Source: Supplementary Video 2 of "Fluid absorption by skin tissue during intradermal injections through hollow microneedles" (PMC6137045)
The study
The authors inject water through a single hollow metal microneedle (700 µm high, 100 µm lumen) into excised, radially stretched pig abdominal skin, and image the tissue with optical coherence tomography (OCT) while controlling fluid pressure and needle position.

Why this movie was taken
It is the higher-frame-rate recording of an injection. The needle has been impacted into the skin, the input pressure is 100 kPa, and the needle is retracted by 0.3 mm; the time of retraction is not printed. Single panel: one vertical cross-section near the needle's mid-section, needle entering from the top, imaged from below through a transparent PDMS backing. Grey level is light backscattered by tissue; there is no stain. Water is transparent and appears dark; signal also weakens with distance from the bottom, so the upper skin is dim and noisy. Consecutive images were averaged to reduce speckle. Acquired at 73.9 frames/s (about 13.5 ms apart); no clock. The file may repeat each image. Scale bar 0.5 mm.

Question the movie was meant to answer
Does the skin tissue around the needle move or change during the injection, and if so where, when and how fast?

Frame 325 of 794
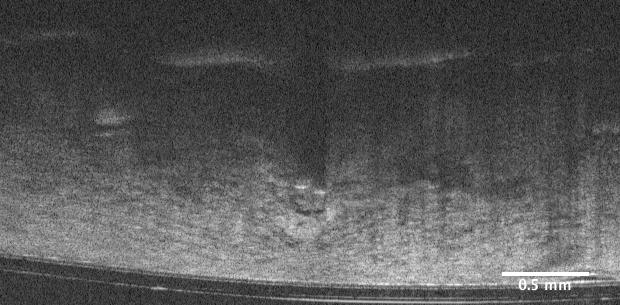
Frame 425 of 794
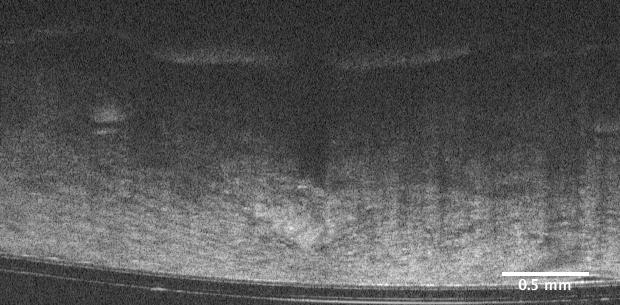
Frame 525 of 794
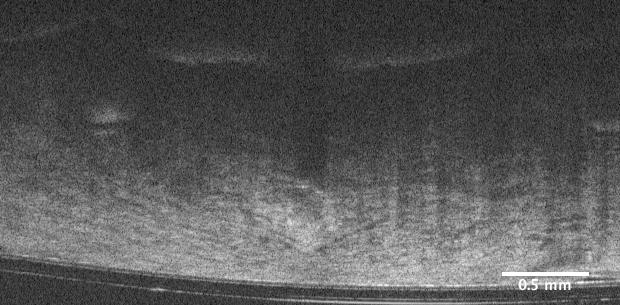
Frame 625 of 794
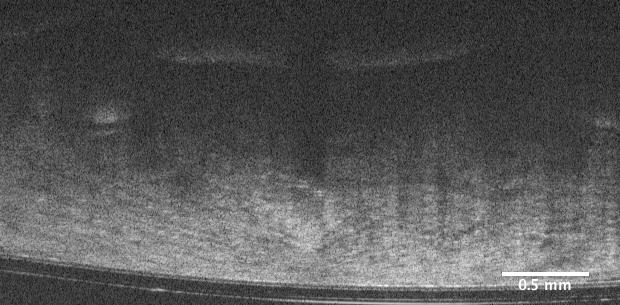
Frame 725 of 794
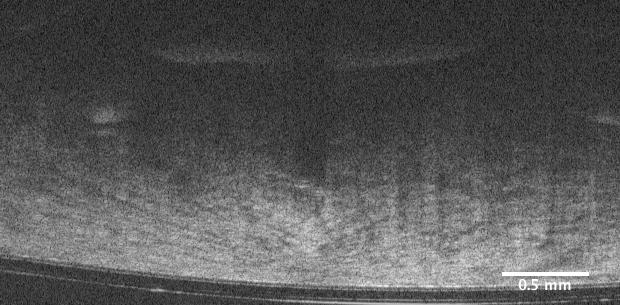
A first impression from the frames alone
The deformation front slows roughly as time to the power 0.4, between spherical filling and diffusive spreading. The notes place the lower edge of the rising tissue at about 0.24, 0.30, 0.34 and 0.38 mm below the tip at frames 425, 525, 625 and 725, roughly 1.9, 3.3, 4.6 and 6.0 s after retraction. The first and last values give an exponent near 0.4. Constant inflow into a simple spherical region would give about 1/3, and diffusive pressure spreading about 1/2. The edge also leaves no dark water line, so it may be a poroelastic strain front and not the water's own edge. Four rough values cannot settle the law, but the front looks trackable in a single unlabelled section.

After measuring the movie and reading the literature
Swelling front in skin slows; 0.4 law fails
When water enters pig skin through a tiny needle, the edge of the deforming tissue is real and slows after the first second, but in neither of the two injections measured does its depth follow the proposed time-to-the-0.4 law.

First, what could not be tested: there is no zero-pressure retraction, no dye and no flow record for this injection, so the cause of the front stays open.

Water pushed into dermis makes tissue deform, and between moving and still tissue lies an edge. The first reader placed it by eye at four times and proposed that its depth below the needle grows as time to the power 0.4, between steady filling and diffusion.

The edge is real in 2 of 2 injections measured. In this one, tissue above it rises at tens of µm/s, tissue below creeps down at 1-2 µm/s, and the pre-retraction null is about 1 µm/s or less. The authors' correlation maps show it as a thin, fading V on the same time base.

The 0.4 law holds in 0 of 2. Three of the reader's depths are within about 0.02 mm of mine; the first is about 0.035 mm too shallow. Eighteen of eighteen analysis variants give 0.10-0.24, and a second track gives 0.21 with a 95% range of 0.18-0.31. In the other injection the apex hardly moves. Against this, the exponent rises with time, and after 3 s alone it is 0.31 with a range of 0.22-0.44, which allows 0.4. A line with an offset fits at least as well as any power law, and with a free offset 1/3, 0.4 and 1/2 cannot be told apart. The curve cannot discriminate mechanisms.

The reference values also need care. Inflow at constant pressure falls; by eye, mean volume in Fig. 2b grows roughly as t^0.53, so simple filling predicts about 0.18, not 1/3. That is near the measured value, but only a consistency check.

One position match remains. The apex descends fast in the first second, reaches roughly the depth where the tip had been, then slows; in the other injection it sits by the old tip. Water filling the needle's former bed would explain this. But the front begins above that depth, the V is far wider than the needle, and the nearby backing could stop the second one. I hold it as a weak lead.

Whether the edge is strain or water is untested: the authors say OCT does not record the fluid, and a thin dark line does border the wedge at some frames.

The paper already reports the front, its V shape, growth and slowing, with strain maps of this injection (Figs 4a, S6, S7d) and traces of the other (Fig. 5b). It gives no exponent. The quantitative claim fails and most of what survives is in the paper.

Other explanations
1. Filling limited by injected volume, no role for the needle bed (about 30%). By eye, Fig. 2b mean volume goes from 0.6 µl (1 s) to 1.25 µl (4 s), roughly t^0.53; its cube root is t^0.18, near 0.21. Against: average of five experiments, a wide V and not a sphere, origin-dependent; Inj1 apex does not move.
2. Elastic recovery of compressed dermis without water (about 15% as sole cause). Fig. S7b, opened, shows only weak, patchy compression after insertion, off the needle axis. Against: in Inj1 flow-sensor volume tracks expansion (Fig. 6a). Not testable without zero pressure.
3. Diffusive pressure spreading (about 7%). Pure t^1/2 from the tip misses by 44 µm RMS; with a 0.16 mm offset it fits as well as others, so diffusion from another origin is not excluded.
4. A true 0.4 law from the tip (under 3%): outside the whole-record interval in Inj2 (0.18-0.31), absent in Inj1; only the late window allows it.
5. Noise or drift as source of the front (under 2%): motion far above the null and an independent map agrees.

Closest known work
Nearest opened: PMC6137045 (source): same front, same movie, same slowing, no scaling law. What is left as new is only the measured depth-time curve, the failure of a single exponent and an untested hint about the old needle position. PMC7010616 (opened at passages): saline swells pig subcutaneous tissue without a pool and spreads to unexpanded edges over minutes; larger volume, other layer, no front law in the passages read. Abstracts only: PMC5454344 (poroelastic cylinder, steady state), PMC10375963 (pressure in soft skin tissue), PMC12350599 (hollow-microneedle model), PMC9802157 (finite size breaks radius-time scaling for a cavity in a soft porous medium).

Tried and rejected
Single-lag correlation without motion search smeared the front. The 3 µm/s threshold catches early bulk motion (0.377 mm at 1 s). High Video 6 thresholds lose the fading front. Side columns give 0.22-0.29 with the tip-height origin. Moving the origin to y=225 raises the Video 6 exponent from 0.09 to 0.25, 0.29 after 1 s. Front position and exponent depend on threshold, one of the reader's own refuting conditions. Inj1 displacement is noisy, with stray points at y 349-383. A check used too shallow an Inj1 tip (250-264); the measured one is 284. First-draft statements withdrawn: that the front starts at the old tip bed, that no bootstrap limit exceeds 0.285 (a second track reaches 0.307, its late window 0.44), and that Fig. S7 clearly supports compression under the needle.

